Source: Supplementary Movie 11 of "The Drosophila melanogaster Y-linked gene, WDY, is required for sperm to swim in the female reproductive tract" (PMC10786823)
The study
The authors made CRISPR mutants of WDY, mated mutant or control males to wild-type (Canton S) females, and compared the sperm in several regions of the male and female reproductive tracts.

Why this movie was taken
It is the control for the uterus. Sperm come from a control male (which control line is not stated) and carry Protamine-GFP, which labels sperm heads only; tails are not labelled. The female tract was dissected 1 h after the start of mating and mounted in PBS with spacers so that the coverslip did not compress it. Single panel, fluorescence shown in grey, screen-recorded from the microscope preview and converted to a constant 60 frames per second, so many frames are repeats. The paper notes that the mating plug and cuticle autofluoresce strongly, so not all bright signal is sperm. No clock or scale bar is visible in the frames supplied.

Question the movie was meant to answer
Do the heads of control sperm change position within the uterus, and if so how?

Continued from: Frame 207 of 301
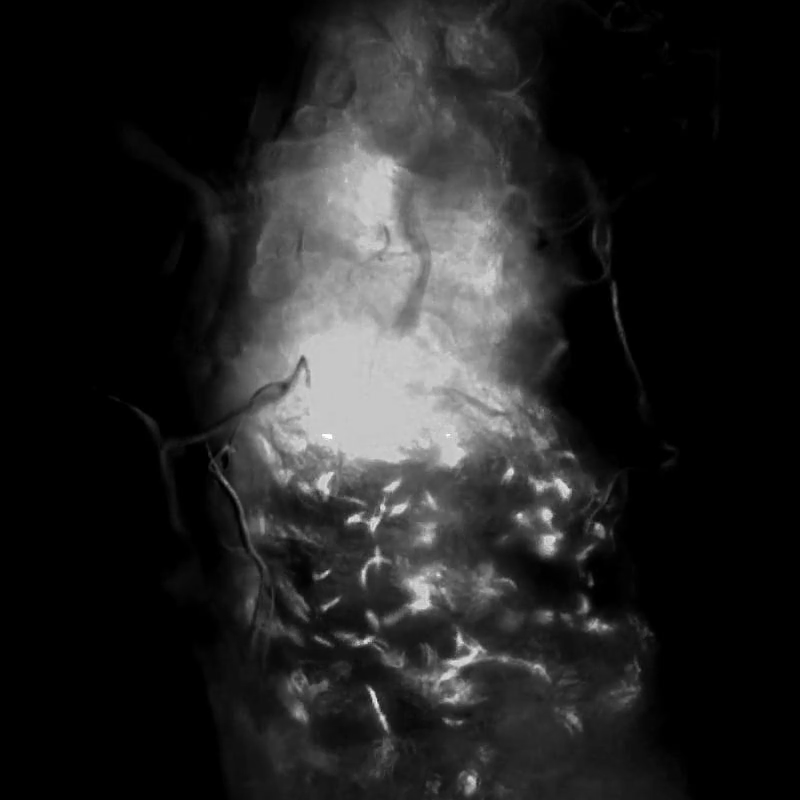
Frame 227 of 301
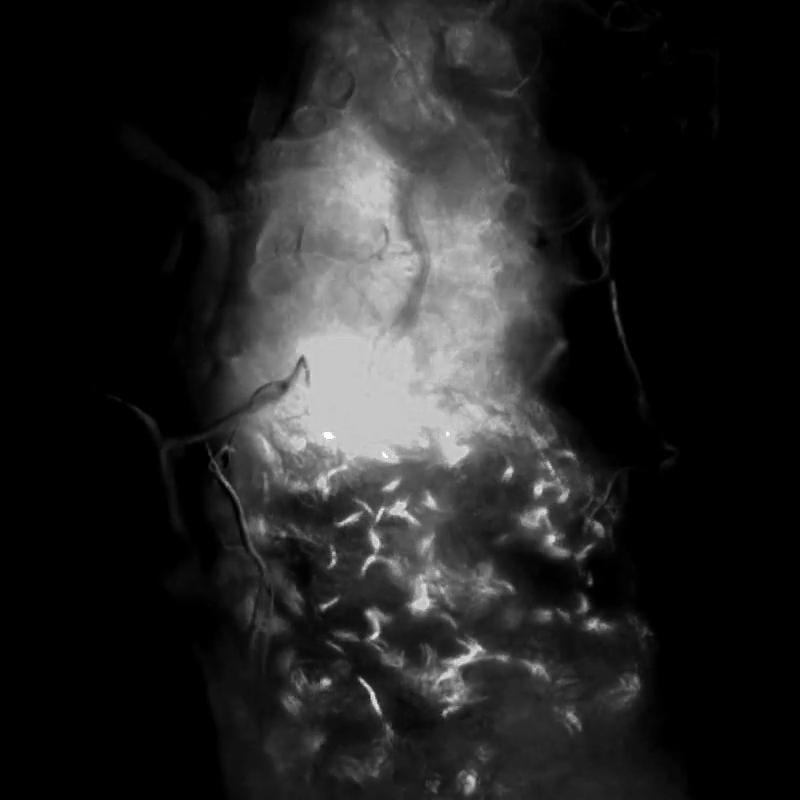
The sperm head that crossed the arch keeps going in the same direction. It slides on toward the plug, links briefly with the group above to form a chain, then leaves a gap above the arch, which stays put. A curved follower behind it reaches the arch's side and lengthens the arch's outline. Nothing here reverses, so one sperm is travelling past another rather than shuttling.

Farther from the plug, a moving head comes up to a compact one that holds its place, and the pair curls into a hook. The small slanting head that rounded the second bend continues lengthwise, now toward the plug, turning upright as its path curves. The head leaving the branched cluster slides free as a wavy strand and curves away across the lumen, while the cluster's core and long trailing strand hold. At the lone head, the plug-side end reaches out and bends toward the plug along a curved line, giving a kinked profile. A second head sliding out over a stationary one would do this.

Haze above the plug changes late, so focus may contribute. The tracheae hold, and movement toward and away from the plug yields no visible progress toward storage.

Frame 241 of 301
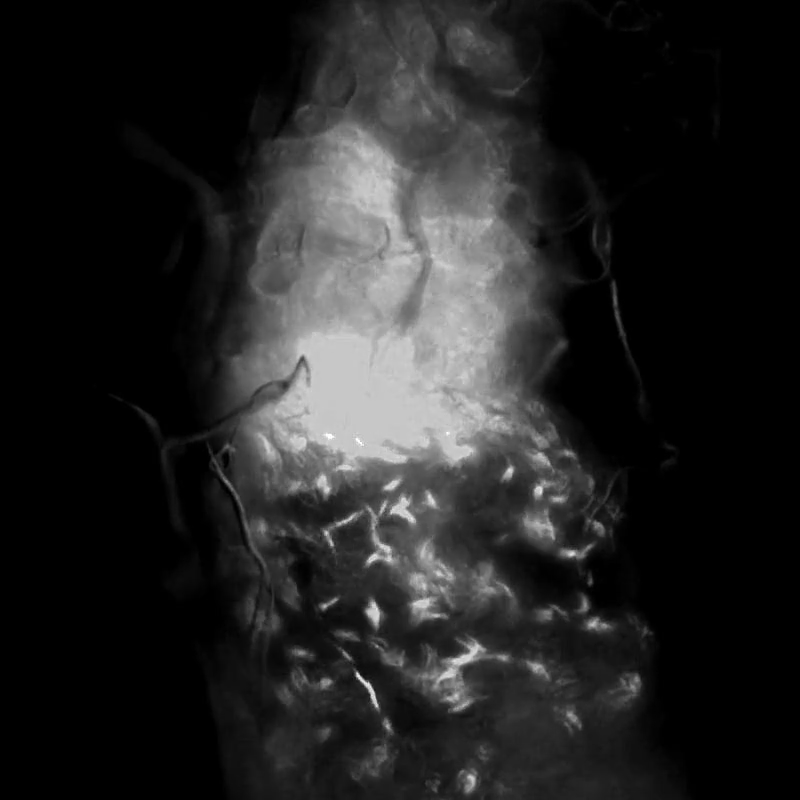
The sperm link up again as several moving heads reach one another. The head that crossed the arch lies in line with the V of heads nearer the plug, while the follower slides along the arch and past its shoulder. End to end, they make a continuous chain. The arch itself remains beneath them, so the chain is probably moving heads overlapping in projection rather than one lengthening cell. To the side, the small curved head that rounded two bends carries on toward the plug and meets a slanting sliver that holds its place, making a bent line by chance contact.

Farther from the plug, the hook collapses abruptly into a thick wedge and stays compact, as expected when a moving head slides over a stationary one. Beside it, the bright mass spreads into several streaks, consistent with stacked heads separating. The head sliding out from the lone one runs farther toward the plug, and its leading end meets a faint sliver travelling the opposite way on nearly the same line.

The branched cluster's upper arms and the tracheae hold, while its lower strand shifts. Sperm still trade neighbours without visible progress toward storage.

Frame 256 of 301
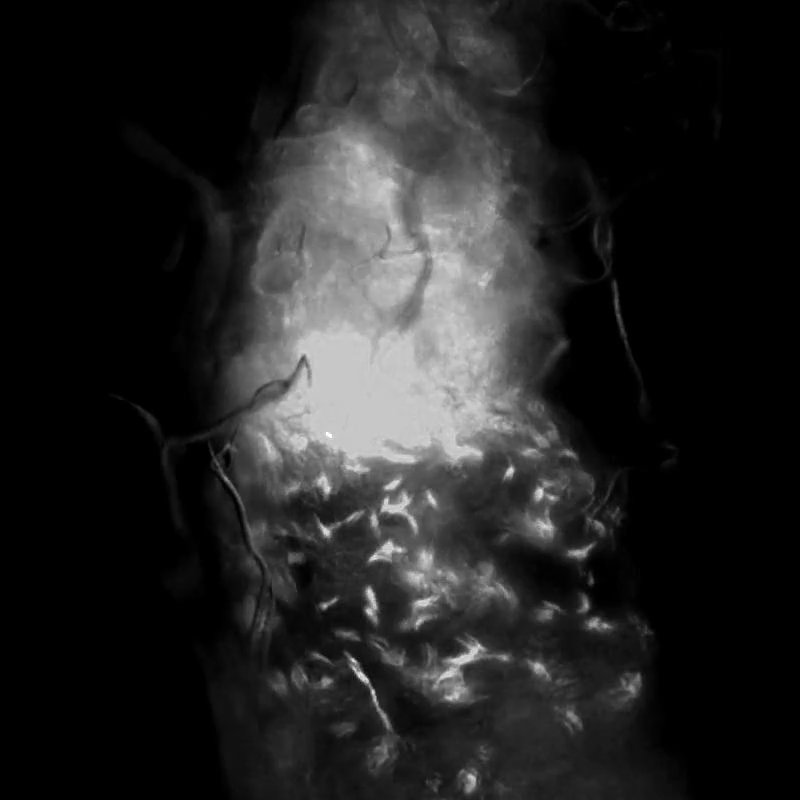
The sperm chain breaks again, so its members were held by passing contact rather than a lasting bond. The head that had crossed the arch lies nearer the plug as a small upright sliver, leaving a dark gap behind it, while the follower stays across the arch and fills it into a triangular patch. The sliver's shortening could be tilt out of focus.

Beside the plug, the former V and its neighbours regroup into an arch with a side arm, and the slanting sliver's junction with the small curved head opens into a shallow V. The thick wedge lengthens into an upright spindle, as expected if the moving head is drawing out from over the stationary one.

The lone streak loses its kink and runs nearly straight, about twice as long as many single heads. This fits two heads end to end, one staying put and one still sliding toward the plug, with a faint third passing it in the opposite direction. The branched cluster's upper arms and the tracheae nearly hold, while its lower strand gathers into a patch. Haze above the plug changes, so focus or tissue is shifting. There is still no shared travel toward storage.

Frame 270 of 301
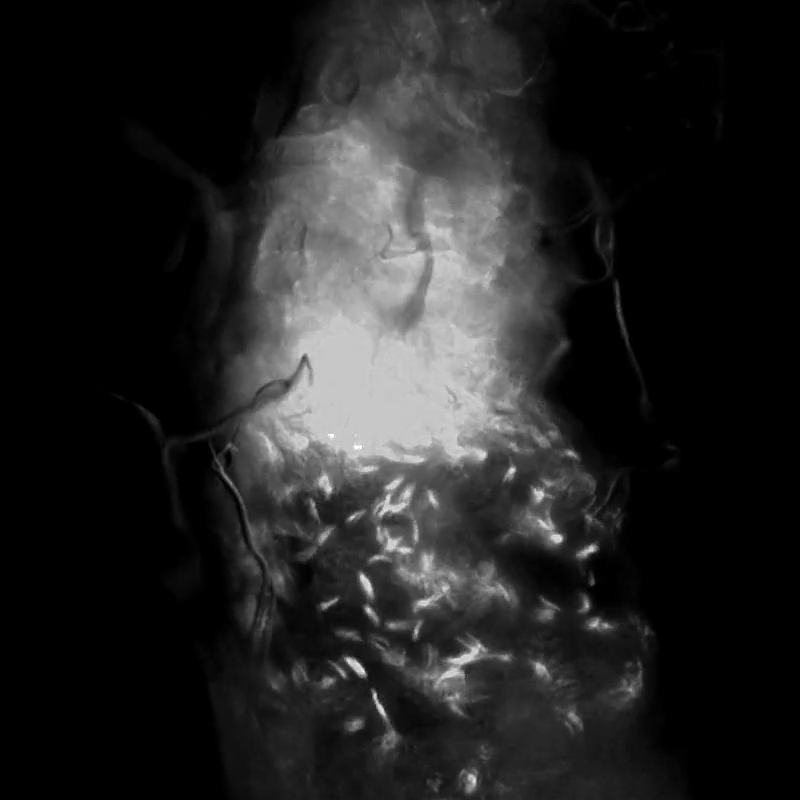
The sperm separate from end-to-end contacts, and the lone streak now resolves into two cells. Its plug-side part becomes a short, thick head that slides on toward the plug, leaving a clear gap from the slender head beyond, which stays. This strongly supports two nuclei passing each other over one bending nucleus. The upright spindle likewise splits into two heads in line: the upper one slides toward the plug while the lower holds its place. Their tails may be sliding along a shared path, but those are unlabelled.

Nearer the plug, the arch's side arm comes away as a separate crescent while the triangular patch below opens, and together they outline a ring of several heads. The neighbouring V first opens wider, then its plug-side arm slides off toward the plug and leaves the other arm behind as a slanting head.

These changes come in two abrupt steps between repeated images, so beat-scale motion remains unreadable. Across the lumen, one head brightens to a compact spot, probably by tilting or refocusing. The branched cluster's upper arms stay in place and the tracheae shift only slightly, again favouring individual tail forces, without shared travel toward storage.

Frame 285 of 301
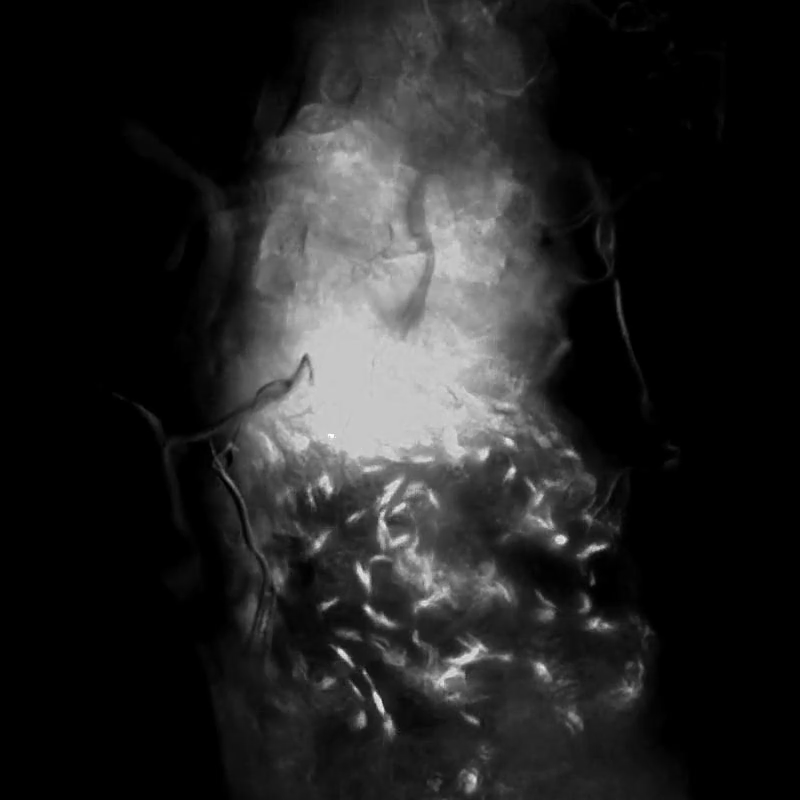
The sperm farthest from the plug move lengthwise in opposite directions along nearly parallel, curved tracks. The short, thick head thins and lengthens as it keeps sliding toward the plug. A narrow sliver that had lain beneath it emerges behind it, going the other way, and lies between it and the slender head beyond, making a row of about three heads. Beside them, another small head glides away from the plug by more than its own length. Two-way traffic on one line fits separate sperm threading a shared bundle of tails, although tilt may add to the length changes.

Nearer the plug, the ring's left side becomes a longer curved line while its lower patch resolves into a slanting head. Its right side then fades and a new arch forms above. The upper of two heads in line continues toward the plug, while the lower stays and is met by a crosswise sliver in a bend that later shortens. The head that left the branched cluster follows a curve back toward it.

Changes again come in two steps. The cluster's core holds, the tracheae move less than a quarter of a head length, and haze shifts, so focus contributes little to these tracks. There is no shared travel toward storage.

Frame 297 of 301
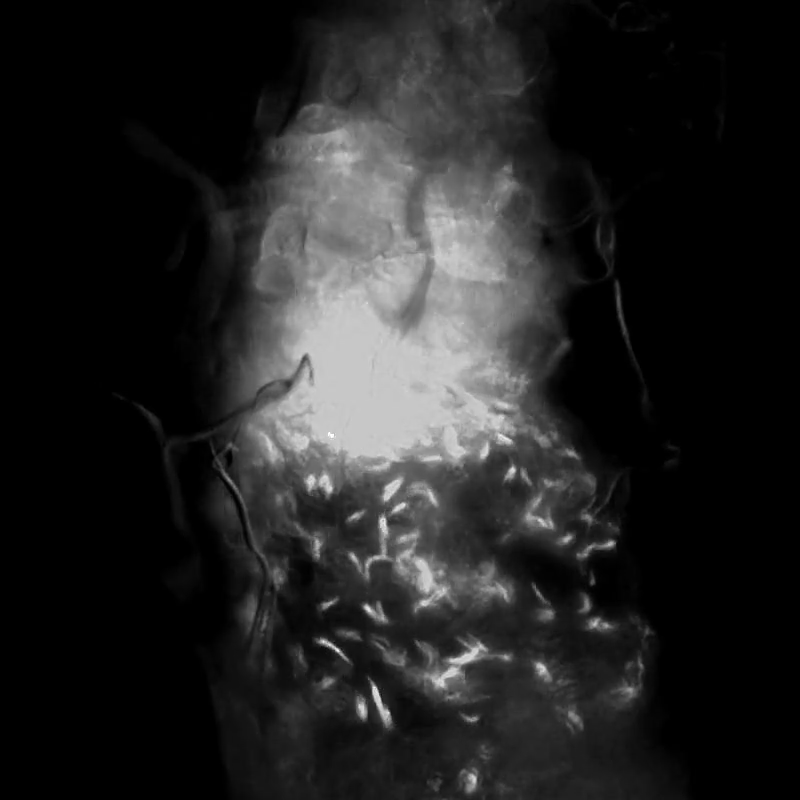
The sperm farthest from the plug pass out of the row they had just formed, each keeping its direction. The upper head slides on toward the plug and bows as its path curves, widening the gap behind it. The sliver that had lain between it and the long slender head runs on into the slender one, and the small side head moves outward until it overlies a compact head, leaving two nearly parallel forms. Opposite movements side by side fit separate tails in a loose bundle.

Nearer the plug, the curved chain breaks into a slanting head and an upright one. A head gliding toward the plug reaches the side of the fixed arch, and the bent figure they make then opens. Across the lumen, the bright spot dims into a short sliver, supporting a nucleus turning from end-on, though refocusing could contribute.

The branched cluster's core and the tracheae nearly hold. Across the movie, then, motile control heads glide lengthwise along curved, crossing tracks at steady pace, passing a scattered set of heads that stay put. The heads show no common direction toward storage, and the unlabelled tails leave their drive inferred.

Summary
The uterus holds a crowded population of control sperm beside the presumed, strongly autofluorescent mating plug. Protamine-GFP shows only the nuclei. Each moving nucleus probably follows its own long, unlabelled, dynein-driven tail: in other work, fly sperm in the uterus and seminal receptacle swim tail first, with the head trailing in all but two of 222 sperm (PMC3098850).

The movie lasts about 5 s of playback but contains only about 46 different images. The moving heads glide lengthwise along smooth, curved tracks, mostly at about 1.5 to 3 head lengths per second of playback. In the first 0.4 s two heads pass each other in opposite directions. By 1.3 s a tight star has come apart, its members leaving on different tracks. From 2 to 4 s one small head rounds two tight bends and heads back toward the plug, covering about five head lengths. Two heads in turn cross the same fixed arched head toward the plug, the first at about 1.6 to 2.3 s and the second at about 3 to 3.7 s. From about 3.2 s one head slides out of the branched cluster and round a curve. By 4.5 s the lone streak farthest from the plug resolves into heads passing in opposite directions.

Many other heads, including the arched head, the lone straight head and the cluster's core, stay in place throughout. The tracheae hold for most of the movie, then shift by about a fifth of a head length near the end.

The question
Yes: many control heads change position within the uterus. They slide along their long axis on curved tracks, turn where the track bends, and keep their direction; none of the heads followed reversed. The T shapes, hooks, wedges and chains are mostly moving heads crossing moving or stationary ones. Frames 123 to 234 (head rounding two bends), 81 to 158 and 158 to 221 (two heads crossing the arch), 193 to 297 (head leaving the cluster) and 256 to 297 (opposite traffic) show this best. Opposite directions on one line, beside nearly still tracheae, argue against uterine contraction or stage drift as the main cause. By contrast, almost all heads stay put in the paper's companion movie of WDY sperm in the uterus, and only a few slide.

What the movie leaves open is which end leads and how the tail beats. Tails are unseen, tilt and focus mimic some shape changes, and the image rate is too low for beat frequency. No shared travel toward storage appears, but 5 s is too short to exclude slow migration.

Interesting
1. Different heads take the same track, sometimes in opposite directions (frames 81 to 221 and 241 to 297). Bundled tails may form lanes that later sperm thread along, though gaps in a crowded ejaculate could guide them equally well. I am confident of the shared tracks and unsure of what makes them. Fast imaging of sperm with differently labelled heads and tails would test this.

2. Stationary heads lie among moving ones for the whole movie, and at least one head slides out of the otherwise fixed branched cluster from about frame 193. The stationary sperm may be immotile, or anchored by tangled tails that still beat. I am fairly sure of the uneven mobility and unsure of its cause. Tail labelling with a viability dye, or gentle dissociation, would separate these.

3. Tissue beyond the plug keeps changing its outline, including a thin dark loop absent in frame 1 but present at frame 81. The female tract may be contracting gently and stirring the sperm. My confidence is low, because focus shift is a strong alternative. Volumetric imaging of labelled muscle, with contraction blocked, would test it.

